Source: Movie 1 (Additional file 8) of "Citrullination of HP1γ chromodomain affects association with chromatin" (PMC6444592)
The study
The authors ask whether a chemical modification of two arginines (R38 and R39) in HP1γ, a protein that reads the histone mark H3K9me3, matters for how it behaves in mouse embryonic stem cells (mESCs) before and during differentiation. They track single molecules in live cells.

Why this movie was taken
It is the wild-type HP1γ example in undifferentiated cells, cultured with LIF. E14 mESCs stably express HP1γ tagged with mEos3.2 and HaloTag. A sparse subset of the tagged molecules is labelled with the dye JF549 and excited at 561 nm, so bright spots report labelled HP1γ. Single grey panel, oblique illumination. Long 500 ms exposures are used so that freely diffusing molecules blur out and molecules that stay put are detected. Stated as 1000 frames at 500 ms. No clock or scale bar; camera pixels are about 156 nm, so the 100-pixel field is about 16 µm if not resized.

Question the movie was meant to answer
How long do individual wild-type HP1γ molecules stay bound in live mESCs kept in LIF?

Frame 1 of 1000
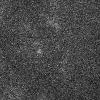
HP1γ in these undifferentiated stem cells probably divides its time between roaming the nucleoplasm and pausing on chromatin. In other work, its chromodomain cups the H3K9me3 tail and its chromoshadow domain pairs it with a second HP1 and recruits partners. In vitro, full-length HP1γ binds little DNA, and it picks out H3K9me3 nucleosomes only when dimerised and when the nucleosomes are compact (PMC4666388). Each grip is weak, so HP1 proteins typically exchange within seconds even in heterochromatin that looks stable (PMC7932698). R38 and R39 lie near the start of the chromodomain, where modifying them could plausibly alter the hold on chromatin. This wild-type protein, in LIF, gives the baseline residence time.

At this moment few labelled molecules are held still: one compact JF549 spot, left of the field's centre, stands out as the best candidate for a chromatin-bound HP1γ. Fainter, broader patches above it and elsewhere could be moving molecules smeared over the 500 ms exposure, molecules out of focus, or several close together. Most HP1γ is unlabelled, so the dark areas do not mean absence of protein, and neither the nuclear edge nor heterochromatin foci can be made out. One frame cannot show how long the spot's molecule stays; later, its loss could mean unbinding, dye bleaching or leaving focus.

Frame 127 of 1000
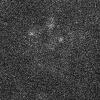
HP1γ molecules mostly take brief holds at scattered sites, but two of them stay longer, so short visits and steadier binding already coexist. At frame 43, three sharp JF549 spots show molecules held through most of an exposure, probably on chromatin, and none is clearly still in place by 65, when a single sharp spot sits elsewhere. The longest stay is at one site that is empty at 65, occupied in every exposure from 67 to 87 within about 0.15 µm, and empty at 89, about 5-11 s depending on the true interval.

About 2.6 µm from it, a second molecule is held from 81 to 91, about 3-6 s. It forms the sharp end of the smear at frame 85, so that smear probably joins a held molecule to a moving neighbour. Both losses are abrupt and fit a weak chromodomain grip letting go, though bleaching would look the same. Each site empties while the other, or a spot elsewhere, is still sharp, which argues against whole-field focus loss.

The broad glow at frame 85 suggests molecules wandering locally or lying out of focus, and by 127 only faint, soft patches remain. Against the sharp spots, the dimmer frame 1 candidate is weaker evidence of binding.

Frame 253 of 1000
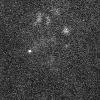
HP1γ keeps making well-separated stops of different lengths, so labelled molecules are still available to bind and bleaching has not emptied the pool. Most sharp JF549 spots last one to five exposures. Molecules at 141-147, 155-163 and 163-171 were each held about 2-5 s at separate sites and then lost abruptly, by release or bleaching.

Two sites behave differently. A dim spot stays within about 0.2 µm in nearly every exposure from 145 to 191, about 12-24 s, probably a bound molecule slightly out of focus. Another site, toward the lower side of the active region, is occupied at 167-173 and 179, empty, occupied again at 191 and at 201-209, and again at 239. Chromatin rich in H3K9me3 could capture HP1γ repeatedly there, although one dye blinking could produce the shorter gaps.

The broader, brighter spot at frame 149 may be several labelled molecules at one site, or a dimer carrying two dyes. Single sharp spots at frames 233 and 253 sit at other positions. A soft patch near the right of the active region in both could be one slowly shifting molecule or two separate ones.

Nearly all signal falls within an upper-central area roughly 8-10 µm across, plausibly one nucleus, though its edge remains unseen.

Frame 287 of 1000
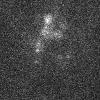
HP1γ moves between brief holds and wide roaming, and this interval ends with an unusually strong sign of movement. At frame 287 patchy JF549 signal forms a branched trail about 5-6 µm long, with brighter knots and a compact spot at its lower end. A fainter signal with a partly similar layout is already present at 285, including a compact spot near the upper knot and a soft band below it, so the trail builds on haze in that part of the nucleus. Several labelled molecules diffusing at once probably blurred together during the exposure, slowing or pausing at the knots. One fast molecule could also contribute, and the trail need not outline a chromatin structure.

Binding before this is short. The molecule at frame 253 holds through 257, about 1.5-3 s, and is gone by 259. The sharp spot at 265 has dimmed and shifted by 267, and the one at 271 is gone by 273. Of two molecules at 281, the broader one was there at 279 and both are lost by 283, when a sharp spot lies about 1.6 µm from the other. These visits last seconds or less, though bleaching and focus loss remain possible.

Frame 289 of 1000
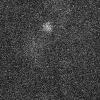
HP1γ's surge of signal falls back within about 0.5-1 s, so the bright branched trail was mostly molecules in motion and not a lasting chromatin structure. Signal over the trail area drops by more than half, to slightly below its level at 285. The side arm and sharp knots are gone, and so is the compact JF549 spot at the lower end, so any hold there was brief unless the dye bleached or the molecule left focus.

What remains is one soft patch about 1-1.5 µm wide, roughly 1 µm below the trail's brightest knot, and a faint haze where the lower trail lay. The patch is much broader than a sharply focused, stationary molecule, so it probably reports HP1γ wandering locally through the exposure, molecules out of focus, or a small mobile group. It could descend from the upper trail, but identity cannot be followed.

The surviving haze suggests that this part of the nucleus holds roaming HP1γ before and after the surge. The loss therefore does not decide between one fast molecule and several independent ones that dispersed. No clear chromatin hold is visible now.

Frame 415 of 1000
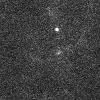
At least one HP1γ molecule now appears to be held stably on chromatin, the longest stay so far. A dim, unsharp signal sits at the site from about frame 319, and a sharp JF549 spot appears at 331, as if a molecule settled there. The spot is present in every exposure to 415, about 21-43 s, and shifts only about 0.3 µm overall, as expected if it rides on slowly moving chromatin or a drifting nucleus. Successive molecules refilling one site cannot be excluded, but with no empty exposure one tight hold is simpler. Contacts through both chromodomains of a dimer, or with partner proteins, might stabilise it.

From 345 to 355 a broad halo surrounds the spot, and by 359 it has gone. A second labelled molecule therefore probably lingered around the same site for about 3-6 s without settling.

A separate molecule about 6 µm away is held from 371 to 383, about 3.5-7 s, while other sharp spots at 311 and 353 are brief. Its site lies within about 0.2 µm of the one used repeatedly before frame 240, which again hints at chromatin that recaptures HP1γ.

Brief and long holds coexist. One dye lasting this long modestly weakens bleaching as the explanation for every quick loss. The stay's end is still unseen.

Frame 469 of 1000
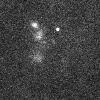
One HP1γ molecule is probably still in the same long hold, while others roam and pause around it. The sharp JF549 spot first seen at frame 331 is present in every exposure, bringing its apparent stay to roughly 35-70 s with no end yet. It moves only about 0.1-0.2 µm here, and the lack of any empty exposure makes repeated refilling of the site less likely, though not impossible.

From 451 to 459 the spot is about 40% brighter and intermittently elongated, then returns to its earlier brightness at 461. A second labelled molecule probably stopped within a few hundred nanometres for about 2.5-5 s and left. A dimmer spot lies about 0.9 µm away at 461 and is gone by 469, possibly that visitor.

About 2.4 µm from the long hold, another molecule is held in all five exposures from 443 to 451, also about 2.5-5 s, drifting about 0.3 µm. Sharp spots at 433 and 441 are shorter.

The soft patches, about 1-1.5 µm wide, are now more numerous beside the long hold. They suggest HP1γ exploring locally, perhaps slowed by repeated weak contacts with chromatin, though defocus could also broaden them.

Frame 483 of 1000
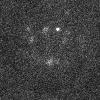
HP1γ shows three kinds of behaviour at once here: one prolonged hold, a few visits of about seconds, and mobile molecules. The long-held spot stays bright and essentially fixed, so its apparent stay reaches about 38-76 s, still without an end.

About 1.7 µm away, a second molecule makes a complete visit. Its sharp JF549 spot is absent at frame 469, present in all four exposures from 471 to 477 within about 0.2 µm, and gone at 479, about 2-4 s. This fits a weak chromatin grip letting go. The neighbour's persistence makes whole-field focus loss unlikely, though bleaching of this one dye is not excluded.

Two spots at frame 481, one of them held since 477, give way to a soft patch about 1 µm away by 483, possibly a molecule released and wandering. The strong soft patches beside the long hold have largely dispersed, so that cluster was transient and not a stable HP1γ domain.

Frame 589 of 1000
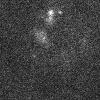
The long HP1γ hold has now ended. Its JF549 spot stays bright and nearly fixed in every exposure through frame 559 and is gone at 561, giving an apparent stay of about 57-115 s. Full brightness in one exposure and nothing in the next suits one molecule letting go or one dye bleaching, so this is a lower limit on binding.

Whole-field focus loss is unlikely, because a site about 2.7 µm away is occupied in every exposure from 487 to 589, about 26-52 s, within about 0.2 µm. Its varying brightness may mean successive molecules refilling the site, or one held molecule shifting in depth. Shorter holds surround it: one molecule stays from 509 to 523, about 4-8 s, and another from about 523 to 541, about 5-10 s. Holds longer than a few seconds are therefore not unique to one site.

Meanwhile, other HP1γ molecules roam. A diffuse patch about 2-3 µm wide appears at similar positions at 557, 571-573 and 587-589 but fades almost completely by 569 and is weak at 577. Mobile molecules seem to pass repeatedly through this region and not to stay confined there, with defocus also possible. Whether any patch includes the lost molecule is unknown.

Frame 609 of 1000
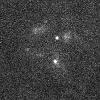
HP1γ goes through a sparse spell here and then binds again, so the labelled pool is not exhausted. Two sharp JF549 spots at frame 593 are lost or softened within one or two exposures, consistent with short holds, and by 601 only dim signals remain. At 603 two new molecules are held about 3.6 µm apart. Both are present in every exposure to 609 within about 0.3 µm, so they have stayed about 2-4 s so far, probably on chromatin.

The site occupied since frame 487 is still occupied through 605, when its signal is elongated, perhaps because a second molecule paused beside it. It is faint at 607 and empty by 609, for a total of about 30-60 s. Release and bleaching both fit. A fainter spot stays at one site from 593 to 609, about 4.5-9 s, possibly a held molecule slightly out of focus.

The diffuse patch present at 589 disperses by 593, another sign that mobile HP1γ gathers in that region only briefly. Another soft patch stays near one place from 599 to 609, probably mobile HP1γ lingering locally or defocused molecules.

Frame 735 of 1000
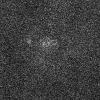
HP1γ lets go of both sites newly occupied at frame 603, at different times, and visible binding then becomes sparse. One of these molecules is gone by 613, after about 2-4 s. The other stays through 621, about 5-10 s, and then vanishes in one exposure, by release or bleaching. A third site is held from 613 to 625, about 3.5-7 s. The faint site seen from 593 lasts much longer: it is occupied in nearly every exposure until about 651, roughly 15-30 s, and is empty at 653.

At 651 two molecules are held about 2.9 µm apart. One lasts from 649 to 655, about 2-4 s. The other site is sharply occupied at 651-653, dim from 657 to 663, empty, and occupied again about 0.3 µm away at 671-675. Refilling or a wandering molecule therefore fits better there than one continuous stay. Further holds of a few seconds follow at 675-685.

Broad patches recur within about 1 µm at several times, suggesting repeated passage or local wandering, with defocus also possible. After 693 only a few brief sharp spots appear, such as 701-703 and 713. The glow across the nucleus has fallen by about a quarter since the start, so gradual bleaching of the labelled pool probably contributes to the lull.

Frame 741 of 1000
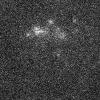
Several labelled HP1γ molecules come into view almost together, so the sparse spell that preceded this was not exhaustion of the pool. Within about 0.5-1 s, between frames 739 and 740, a bright JF549 patch about 2 µm wide appears, with a softer patch and compact spots nearby. This is more signal than one dye usually gives, so several molecules probably entered the focal layer or wandered through this region, though dark dyes switching back on could contribute. Frames 740 and 741 look like one repeated exposure, so they do not show that the cluster lasts.

One molecule is held more firmly. Its sharp spot is absent at 735, present at 736 and 739, and still there but dimmer at 741, within about 0.1 µm, so its stay so far is at least about 1-2.5 s, probably on chromatin. Another, sharp at 739, has only a dimmer successor about 0.5 µm away, so it shifted or was replaced. The broad patch at 735 fades and spreads by 739, as expected for mobile HP1γ.

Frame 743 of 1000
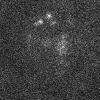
HP1γ redistributes again within about 0.5-1 s, so the burst of signal was a passing crowd of mobile molecules and not a lasting cluster on chromatin. The bright JF549 patch about 2 µm wide is gone. Simultaneous bleaching of several dyes is less likely than dispersal or movement out of focus, and the sharp spots now present argue against whole-field focus loss.

Two molecules are now held about 1.6 µm apart, at sites without sharp spots at frame 741. Either could have come from the dispersed patch, but identity cannot be followed, and one exposure does not give a stay. None of the earlier compact spots is clearly retained in place, so the stay that began by 736 probably ended within about 2-4 s, by release, bleaching or movement out of focus.

A diffuse patch about 2-3 µm long now lies roughly 1.8 µm from the earlier softer one, probably HP1γ roaming between holds, or defocused molecules.

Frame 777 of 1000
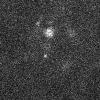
HP1γ binds only briefly over this interval and otherwise roams. The two molecules held at frame 743 are gone at 745, so those visits lasted under about 1-2 s, unless bleaching or loss of focus cut them short. The longest visit is at a site empty at 749, sharply occupied from 751 to 755, dark at 757, sharp again at 759 within about 0.2 µm, and lost by 761. This is about 2.5-5 s in all, either one molecule whose dye blinked or two visits to the same site. About 3 µm away, another molecule is held through 761, 763 and 765, about 1.5-3 s, and is gone at 767. Two very sharp JF549 spots at 771 are lost by 777, when a molecule is held at a site empty at 773.

Mobile HP1γ keeps regrouping as well. A soft patch at 771 has a brighter, tighter successor by 775, still in place at 777 and about 1.5 µm wide. Its internal knots suggest several molecules wandering locally or pausing there, or molecules coming closer to focus. A dense chromatin domain that slows HP1γ would fit, but earlier bright patches dispersed quickly, so its persistence is untested.

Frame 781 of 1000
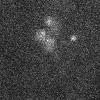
HP1γ abandons the bright patch seen at frame 777 and spreads around it, which favours a short-lived gathering of mobile molecules over a lasting domain. The JF549 patch stays in place and tightens to about 1 µm at frame 779, so its molecules were slowed or confined for at least 0.5-1 s. By the next exposure, at frame 780, three dimmer, broader patches lie about 1.3-1.6 µm from its centre. Diffusing HP1γ could cover that distance in the time, but the patches may also hold new arrivals, or one molecule that visited several places during the exposure. This weakens the dense-chromatin idea without excluding a domain that molecules simply left.

The sharp spot at frame 777 is gone by 779, so that visit lasted under about 2-4 s unless its dye bleached or it left focus. A new compact spot away from the cluster is probably a molecule held or barely moving. Frames 780 and 781 look like one repeated exposure, so its stay is untested.

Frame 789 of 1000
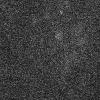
HP1γ moves from a loose group of wandering molecules to a few brief pauses, and then almost no held molecules. By frame 784 the three JF549 patches have become tighter spots. The lower patch has a sharp successor within about 0.5-0.8 µm, probably a molecule stopping on chromatin. The left patch shrinks and dims nearly in place. Two compact signals lie about 1-1.7 µm from the upper patch, so new arrivals are as likely as the same molecules. The isolated spot at frame 781 is gone, limiting that visit to about 1.5-3 s.

By frame 789 all four brighter signals have gone within about 1-2.5 s, leaving one dim patch about 1 µm wide and faint haze. Release and dispersal would fit, but so would a shift in focus, because no bright held molecule remains as a reference; bleaching of all together is less likely. The one faint compact spot is weak evidence of binding. This further weakens the idea of a lasting HP1γ domain here.

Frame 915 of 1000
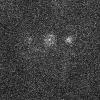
HP1γ is mostly roaming or lingering loosely through this interval, with few convincing holds. More than half of the exposures show no bright, sharp JF549 spot, and the glow across the nucleus is now about a third lower than at the start, so bleaching has probably thinned the labelled pool.

The main exception is one molecule held from frame 875 to 887 within about 0.2 µm, about 3.5-7 s. It is absent at 873 and 889 and varies in brightness, perhaps because it lies near the edge of focus. A second is held nearby at 875-879, about 1.5-3 s, so seconds-long binding still occurs. Other sharp spots, as at 791 and 799, are single looks.

Soft patches about 1.5-2 µm wide recur in the same nuclear region. Each keeps its place for only about two or three exposures, as at 851-853, 855-857 and 871-875, and the region is nearly clear between some of them, at 867-869. Separate molecules passing through therefore fit better than one slowly wandering group.

By frame 915 three signals lie about 3 µm apart, so labelled HP1γ is still available. The most compact is probably a molecule held or barely moving. The middle one, a bright point within a round halo, could be a molecule pausing during a local wander, or a bound molecule out of focus.

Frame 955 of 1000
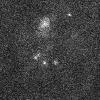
HP1γ returns to clear chromatin holds by the end of this interval, so the earlier scarcity of sharp spots did not reflect a fully used-up pool. Sharp JF549 spots at frames 927, 939 and 947-955 also argue against lasting focus drift.

The three signals of frame 915 are gone or dispersed by 921, the middle one lingering in place through 917. Of two sharp spots at 927, one is a single look. The other is held from 925 to 929, about 1.5-3 s, and its site is occupied again within about 0.3 µm at 949-953. This could be chromatin that recaptures HP1γ, a blinking dye or chance.

The longest stay begins at 947: one molecule remains in all five exposures to 955 within about 0.3 µm, about 2.5-5 s so far, and at 955 a second stops about 0.6 µm away. By then, compact signals gather within about 3 µm, with another isolated spot farther off.

A bright patch with a fainter tail, together about 3 µm long, probably shows several mobile molecules. Sharp spots in the same exposure rule out whole-field blur, though those molecules could lie at another depth.

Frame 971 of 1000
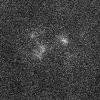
HP1γ goes from clear holds to roaming, binds briefly again, and ends mostly mobile. The compact holds of frame 955 are all gone by 958, within about 0.75-1.5 s, ending the possible stay that began at 948. A passing focus shift is a weaker explanation, because sharp JF549 spots return by 960 and 963 without clearly refilling those sites.

One molecule makes a well-bracketed visit: absent at 958, fixed within about 0.1 µm at 960 and 963, and gone by 966. It stayed at least about 0.75-1.5 s and under 2-4 s, as a weak chromatin grip would allow, though bleaching could end it too. A second site, dim at 966 and sharp at 968 within about 0.2 µm, is empty by 971, a similarly short visit or two.

By 971 broad patches dominate. A bright knot inside one, about 1 µm from the lost spot, may be a molecule pausing during local wandering; whether it is the same one is unknown.

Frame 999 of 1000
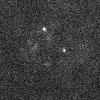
HP1γ shifts from roaming to a firm hold, and at least one molecule is still held as the recording ends. The broad patches fade by frame 977-979. At 981 a softer signal with a bright knot appears, and at 983 a sharp JF549 spot lies about 0.4 µm away, possibly one molecule slowing and then settling on chromatin. That spot is present in all nine exposures to 999 within about 0.2 µm, so the stay is at least about 4.5-9 s, with its end unseen.

Other visits are shorter. A sharp spot is held at 981-983, about 1-2 s, and another appears only at 993, unless their dyes bleached. The steady neighbour argues against whole-field focus loss. The second spot at 999 is already in place at 997 and its end is also unseen.

Overall, wild-type HP1γ makes mostly visits of about one to three exposures, a few seconds or less, and rare stays of tens of seconds. The glow across the nucleus ends about 40% below its starting level, so bleaching is substantial. Together with unfinished stays, it means this movie alone cannot give a true residence time.

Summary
HP1γ in these undifferentiated stem cells alternates between roaming and pausing, probably on chromatin. In other work, its chromodomain grips H3K9me3 weakly, and in vitro it needs dimerisation and compact nucleosomes to bind this mark selectively (PMC4666388), so frequent release is expected. Times below take 0.5-1 s per distinct exposure, which is two file frames.

Most sharp JF549 spots, which mark held molecules, were brief. Of about 300 clear visits, roughly 60% filled a single exposure and nearly 90% lasted three exposures or fewer. A few percent lasted about 2.5-10 s, such as frames 67-87 and 603-621. Two sites stayed occupied far longer: one in every exposure from 331 to 559, about 57-115 s, lost in a single step, and one from 487 to 605, about 30-60 s, possibly by successive molecules. Two dim sites, at 145-191 and 593-651, lasted about 12-30 s.

Between holds, soft patches about 1-2 µm wide suggest HP1γ moving locally, though defocus could contribute. They dispersed within seconds. Binding recovered after each lull, but the glow across the nucleus fell by about 40% and new visits roughly halved, so the labelled pool shrank without being exhausted.

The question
The movie answers this partly. Wild-type HP1γ in LIF mostly stays bound for up to a few seconds, with occasional stays of tens of seconds to about one or two minutes. Frames 469-479 and 959-965 bracket short visits; 329-561 bracket the longest. The stay begun at 983 has no visible end at 999. For comparison, fission yeast HP1 proteins Swi6 and Chp2 average about 2-4 s after bleaching correction (PMC11472046).

These are apparent stays. Bleaching, focus loss, refilling of sites and the uncertain interval prevent a true residence time, and holds shorter than an exposure are blurred out. Single-exposure spots may include molecules that only slowed. An average needs many tracked molecules and a bleaching correction. This movie alone cannot show what R38 and R39 do; the study's single example of the mutant in LIF shows a similar mix of mostly brief and a few long stays, but one cell each cannot test a difference.

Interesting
1. HP1γ holds range from under a second or so to about a minute or more. Long ones could reflect dimers gripping two H3K9me3 tails, or partner contacts. Confidence is fairly high that a long stay occurred, because one site was filled in 115 successive exposures, but low on its cause. Test: compare survival curves for chromodomain and dimerisation mutants, using several time-lapse intervals to correct bleaching.

2. HP1γ returns to sites it used within the previous 40 exposures about twice as often as expected if visit positions were shuffled in time, as at the site filled at 167-173, 201-209 and 371-383. H3K9me3-rich chromatin may recapture HP1γ; dye blinking, dim gaps in a stay or slow changes in which molecules are in focus could also contribute. Confidence is moderate for the excess, low for its cause. Test: label HP1γ with two dyes and image a heterochromatin marker, asking whether both colours return to the same places.

3. Some signal stays within 1-2 µm during an exposure, and bright gatherings appear and disperse within seconds (741-743, 775-781). HP1γ may be slowed by repeated weak contacts, crowd by chance, or be one molecule visiting several places during an exposure. Confidence is low, because defocus looks similar. Test: track molecules at about 10 ms with three-dimensional localisation, alongside a HaloTag-NLS control.

